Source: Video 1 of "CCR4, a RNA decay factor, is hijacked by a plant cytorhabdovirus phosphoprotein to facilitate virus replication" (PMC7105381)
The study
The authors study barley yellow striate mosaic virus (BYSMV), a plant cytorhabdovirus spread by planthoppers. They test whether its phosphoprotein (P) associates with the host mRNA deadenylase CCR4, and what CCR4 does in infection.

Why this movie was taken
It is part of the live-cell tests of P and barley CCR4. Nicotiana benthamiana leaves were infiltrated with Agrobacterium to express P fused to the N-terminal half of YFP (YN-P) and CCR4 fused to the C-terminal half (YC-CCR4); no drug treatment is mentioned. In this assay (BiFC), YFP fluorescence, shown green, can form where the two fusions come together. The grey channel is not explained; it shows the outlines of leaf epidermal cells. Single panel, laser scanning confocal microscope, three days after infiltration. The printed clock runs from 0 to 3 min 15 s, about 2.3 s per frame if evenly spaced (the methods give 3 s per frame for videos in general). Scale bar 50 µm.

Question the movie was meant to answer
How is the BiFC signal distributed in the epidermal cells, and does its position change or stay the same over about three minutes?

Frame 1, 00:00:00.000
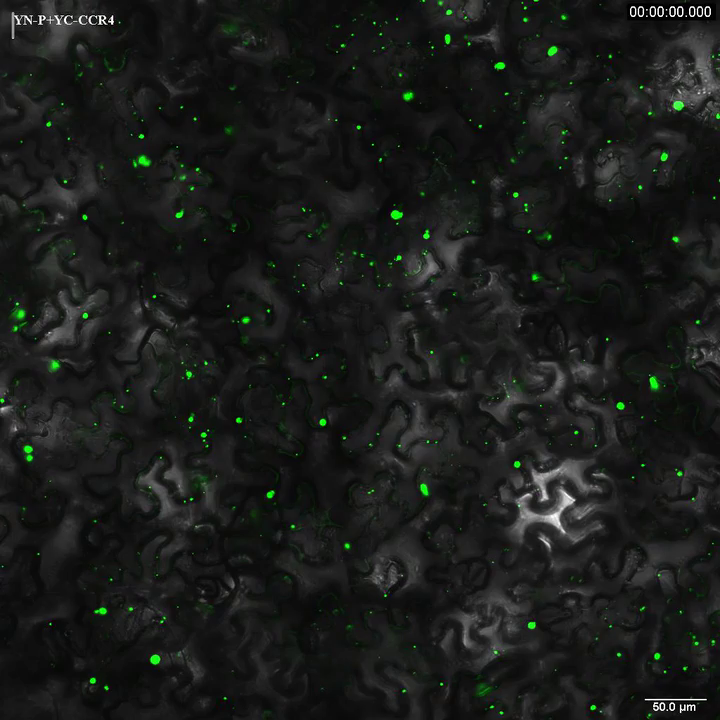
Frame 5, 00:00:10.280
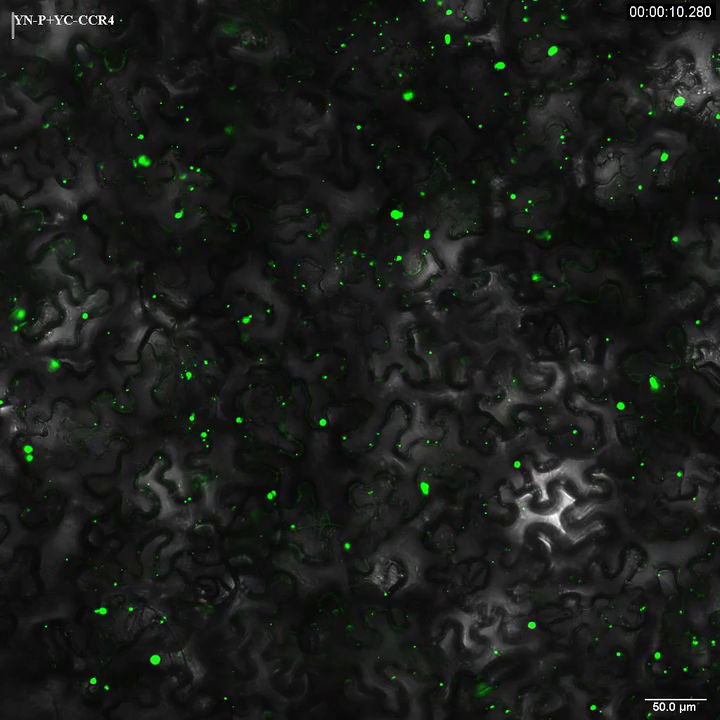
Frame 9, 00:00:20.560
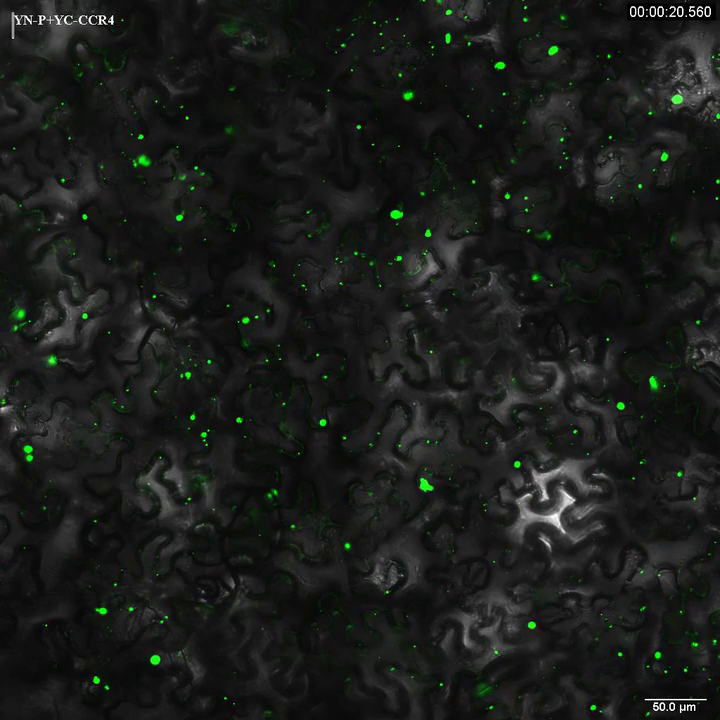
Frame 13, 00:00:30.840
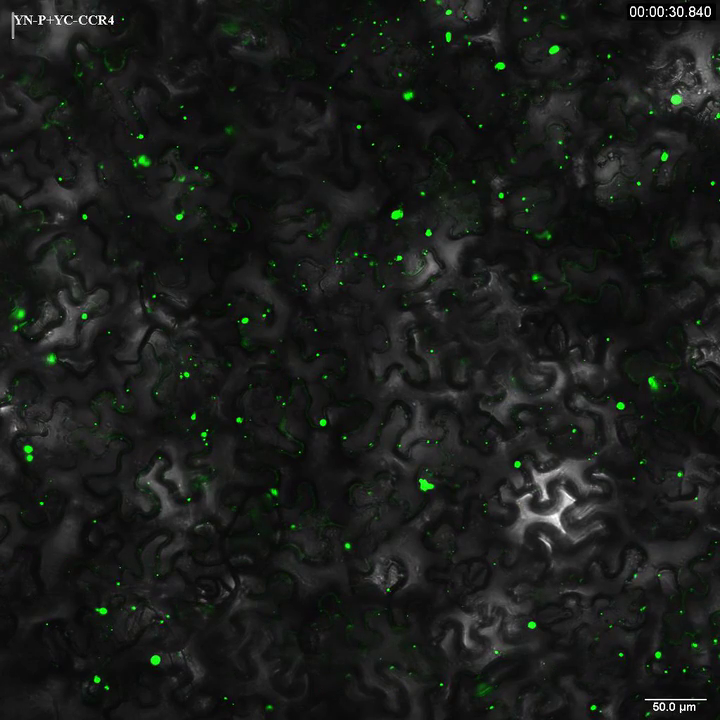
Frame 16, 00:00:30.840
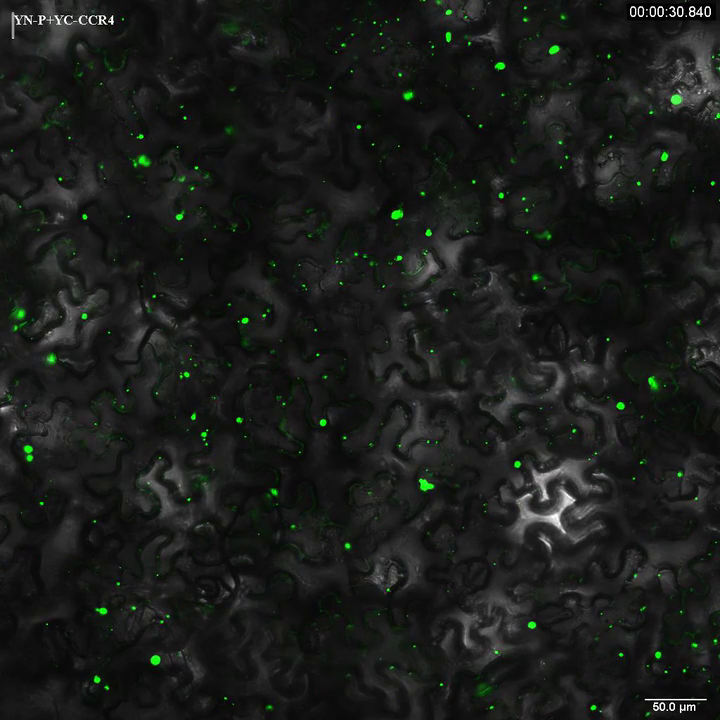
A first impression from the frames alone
A dim blur builds over three minutes into a bright, branched P–CCR4 body about 15 µm long that never rounds up. Seen: at 0:00 this is a faint smear. A bright knob is present at one end by about 0:41, a bar joins the knob by about 1:22, and from about 2:23 to the end it is a bright, irregular, branched body in nearly the same place. It brightens while the number of visible bodies in the field falls by about a third, so it runs against the general trend. Known: BYSMV P granules alone are reported to be liquid-like and to fuse (PMC8887900), so an irregular shape held for a minute or more would be unexpected for a simple droplet. Inference: granules may be piling up without relaxing (gel-like or scaffolded material), or an extended structure may be rising slowly into the focal plane. The notes mention this brightening in passing but do not follow it as one continuous process.

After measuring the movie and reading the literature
A viral protein clump probably drifting into focus
One dim smear that seems to grow into a branched viral protein clump is more likely a ready-made clump moving into the microscope's thin focal slice, because its parts are already visible at the start and nothing is seen joining it, but without a depth scan this cannot be proved.

What cannot be shown comes first. The movie is a single optical section, so depth movement is inferred, and one of two lobe-width tests went against it.

The reader saw a real brightening: green signal rises 2.3-fold over 20 distinct images, and the late body is irregular, 12-14 um long. The stepwise story is wrong. Knob and bar are present at 0 s and the bump between them is already discernible. The three parts brighten in overlapping courses, the right end first, and in 20 images no granule is seen to join; the one close neighbour moves away. The body travels about 5 um while cell outlines shift little over 1 um.

The bar narrows from about 6 to about 3.5 px as it brightens (rho -0.94), which growth alone does not predict. I checked whether blur and brightness go together elsewhere. In 10 of 11 chosen stationary bodies that dim, width rises as brightness falls; the neighbour at (535,277) goes from 5.6 to 7.7 px. Ten chosen constant bodies remain bright, so the count does not fall by general bleaching, and no uniform focus shift is enough. Local rise or tilt with slow sample drift fits best. Against this, the right lobe gains signal without narrowing (rho 0.34), half-maximum area rises, field-wide grey sharpness is flat and the blur-template fit was indecisive. I therefore give entry into focus 0.75 for this one body, with some real growth alongside as the main rival.

The irregular shape stands apart from the brightening. The source paper shows lobed clumps of the same pair in Fig 1E, and bars, bent bodies and a cross in Fig 5-figure supplement 4A, without discussing shape. Fig 3A has irregular P-L clumps with free mCherry in place of added CCR4, so CCR4 overexpression is not needed for such outlines. The Rub controls are blank. A later paper reports that P alone forms spherical, fusing granules with 56.7% FRAP recovery. Whether these clumps are gel-like, locked by BiFC, or droplets touching on ER and actin was not tested and cannot be told at 0.8 um per pixel.

Build-up was seen in 0 of 5 other movies, but only Video 4 was measured, with three bodies. The observation is partly confirmed. Of the reader's two readings, piling up is not supported, and slow entry into the focal plane is favoured but unproved. What is left as new is small.

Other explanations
1. Entry into focus plus some real growth or compaction: about 0.11. The non-narrowing right lobe and larger area fit it; needs a z-stack.
2. Assembly by joining granules: about 0.07. For: 2.3-fold flux. Against: 0 arrivals in 20 images, parts present early. Joining of a large separate piece can be seen at this sampling: the clump at (425,482) meets one between frames 34 and 47.
3. Gain of diffuse protein or BiFC maturation in place: about 0.06. Against: bar narrowing, and 10 constant bodies show no general gain. Correction: bodies with large flux gains do exist elsewhere (ratios 1.5 to 4.5 at five sites); some are newly arrived or moving bodies, others also sharpen.
4. Display, bleaching or splice artefact: about 0.01.
Nucleus or chloroplast: no marker, not tested.

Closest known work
PMC7105381 (source, opened in passages): nearest. Same protein pair and equally irregular bodies in stills. Left as new: only that one such outline lasts one to two minutes in a movie, which is minor.
PMC8887900 (opened in passages): BYSMV GFP-P granules are spherical, fuse, recover 56.7% in FRAP and are tethered to ER/actin. Differs: P alone, round, no CCR4 pairing.
PMC12366689 (opened in passages): rice stripe mosaic virus P granules fuse and split, about 36% FRAP recovery. Different virus.
Fang et al. 2019, cited by the source, was not found and not read.

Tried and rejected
Right-lobe width: does not narrow, against the focus reading. Half-maximum area rises 50 to about 80 px, against. Blur-template fit: blur helps early frames only slightly (0.842 to 0.876 at 10 s); does not separate focus from growth. Field-wide grey sharpness: flat, 2.83-2.89, no proof of general defocus. Whole-body edge gradient 0.25-0.39, noisy. Fixed-window compactness 4.08 to 3.99, uninformative for a moving body. General bleaching as cause of the falling count: rejected, since several large bodies hold their signal.

